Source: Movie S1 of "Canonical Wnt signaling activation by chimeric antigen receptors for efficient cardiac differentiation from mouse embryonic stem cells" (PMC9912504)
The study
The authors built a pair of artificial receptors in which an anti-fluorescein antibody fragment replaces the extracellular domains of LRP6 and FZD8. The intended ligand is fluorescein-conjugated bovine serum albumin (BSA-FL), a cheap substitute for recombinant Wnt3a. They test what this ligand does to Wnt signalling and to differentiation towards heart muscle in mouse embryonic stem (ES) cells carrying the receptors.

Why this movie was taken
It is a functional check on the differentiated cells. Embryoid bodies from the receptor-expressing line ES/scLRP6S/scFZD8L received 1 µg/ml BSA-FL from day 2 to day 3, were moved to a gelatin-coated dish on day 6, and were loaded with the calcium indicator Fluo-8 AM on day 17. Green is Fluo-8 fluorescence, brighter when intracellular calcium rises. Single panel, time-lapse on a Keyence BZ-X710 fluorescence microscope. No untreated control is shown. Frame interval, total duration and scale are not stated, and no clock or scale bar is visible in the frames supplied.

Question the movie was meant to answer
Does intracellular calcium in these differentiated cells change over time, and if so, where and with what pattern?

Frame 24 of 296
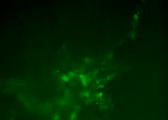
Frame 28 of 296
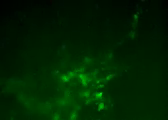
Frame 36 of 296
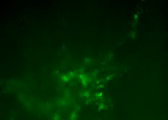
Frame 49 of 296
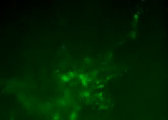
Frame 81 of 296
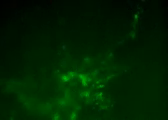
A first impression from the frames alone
The nearest neighbour fires last: distance does not predict activation order. Seen: at frames 24, 81, 194 and 253 the first spot, outer-edge streak and upper margin are already rising while the second site is still near rest. The second site follows one to two frames later in every cycle. Yet it is the closest of these sites to the first spot; the upper margin is more than twice as far away and rises with the first spot. Known: uniformly coupled muscle should activate roughly in order of path length from the origin. Inference: the second site may sit behind a weak, high-resistance junction or a longer route, or it may be excited on time but release calcium more slowly. The other sites may instead be triggered together from a source below the focal plane. The fixed lag without failed beats would suit a weak but reliable junction between two small muscle groups.

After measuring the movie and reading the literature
One beating spot lights up slightly late
In one cluster of stem-cell-derived heart cells, one spot begins its calcium flash about 20 thousandths of a second after its neighbours in all five beats, but its flash also has a different shape, so a late-arriving beat is not shown.

The tests that would show a weak junction (voltage imaging, gap-junction block, uncompressed frames) cannot be run here, and the one delay test that could be run came out against a simple delay.

The movie shows one patch of beating heart-like cells, grown from mouse embryonic stem cells, flashing with calcium five times. The first reader noticed that a spot close to the brightest one lights last. That holds: in five of five beats it is the last of six sites from the foot of the rise to 70% of peak. It no longer holds near the peak, where it is last in one of five. The lag behind the first spot is 1.2-1.9 frames at the foot and 0.3-1.0 at half-height. Changing the measured area or subtracting background does not remove it.

The file is heavily compressed. Apparent reference frames show the lag clearly in three of five beats and weakly in a fourth; the third beat has none during its rise. Imitating compression gave too small a delay.

The paper supplies a likely clock. The five beats in Figure 3F match this movie's intervals and length, implying about 13 ms per frame, and so a lag of about 20 ms at the foot and 9 ms at half-height.

The inference from distance is weaker. It treats the first spot as the origin, yet the streak starts earlier in five of five beats. From the streak, the late spot is about as far as three other sites. It is later than those too, so distance does not predict order, but 'nearest fires last' depends on the starting point, and depth is unseen.

The late spot also has a different waveform: it starts late, yet falls early. A pure delay would do neither that nor fit well. Making the first spot's curve steeper, with no delay, fits the rise better than a delay in five of five beats. Against this, in four of five beats the rise is still later than the fall predicts, so a small delay plus a shorter transient remains possible. I put different calcium kinetics or mixed signals at 0.45, later activation at 0.35, and artefact or motion at 0.2.

The paper reports only regular oscillations and one trace. Slow, uneven, block-free conduction in mouse stem-cell-derived heart cells is already published (PMC4585316). What is left is one late-starting site in one field, without a control, scale or voltage: real in the pixels, cause untested, modest interest.

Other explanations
1. Later electrical activation of the second site by a longer or weakly coupled path (includes the reader's high-resistance junction; direct junction from first to second about 0.1). FOR: late in 5/5, no failed beats, rise/fall hysteresis in 4/5, step in the lag map over a few pixels (blur between two patches could also give its intermediate band). AGAINST: pure delay loses to shape in 5/5 beats; second is not last at 90% (1/5); it falls early; first is not the earliest site; no voltage, scale or gap-junction test. Must coexist with a shorter transient. Probability 0.35.
2. Out-of-plane or streak-side origin, making distance from first irrelevant. A contributor, not exclusive. FOR: streak and far-upper usually lead; rank rho of lag with distance is 0.77-0.89 at 10% from the upper sites, -0.89 from first. AGAINST: n=6 and origins picked after looking; from the streak rho is only 0.26 (10%) and -0.09 (50%); a plane wave gives R2 0.48-0.55 and leaves second 0.4-0.9 frame late. About 0.4 as a contributor.
3. Codec or display artefact. FOR: flat peaks here versus sharp ones in Fig 3F, one-frame jumps, only 3 of 5 beats clearly checked on reference frames; a display non-linearity would also resemble a power law. AGAINST: 5/5 repeat, dead-zone test too small. Probability 0.15.
4. Contraction moving a bright cell into place. FOR: rest structure differs in shape from the flash. AGAINST: almost no pixel nearby darkens (summed gain 3776, loss 2). Probability 0.05.

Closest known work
Nearest opened: PMC4585316 (passages): mouse ES-cell-derived cardiomyocyte strands conduct slowly (5.5 vs 34.9 cm/s), attributed partly to low Cx43; mixed strands show heterogeneous, meandering propagation without block. Same: uneven but reliable activation in mouse ES-derived heart cells. Differs: electrical recording, patterned, paced. Left as new here: only a late-starting, shorter calcium transient at one site of one unpatterned, spontaneously beating field. PMC4710702 (opened, passages): regional calcium synchronisation in human iPSC clusters, 49 regions at 14.7 frames/s, too slow for a 10-20 ms lag. PMC4575154 (opened, passages): mouse ES cardiomyocytes express connexins; no spatial delay in what I read. PMC6331446 (abstract opening only): trabecular geometry hypothesised to set the path in embryonic mouse heart. PMC8178324 (abstract opening only): synchronised beating in clusters.

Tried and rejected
Pure delay: worse than a shape change in 5/5 beats. Pure shape change: best simple fit, but does not explain the rise/fall hysteresis in 4/5 beats. Codec hold: too small, but beat 3 unchecked on reference frames. Motion: no matching darkening. Background light: subtraction changes nothing. Saturation: none. Plane wave: R2 0.48-0.55. Per-pixel lag versus distance from first: rho -0.24 with second, -0.09 without, so the trend is mostly that one site. First spot as origin: unsupported. Could not be run: voltage, gap-junction block, connexin staining, uncompressed data, replicate fields, conduction speed (no scale).

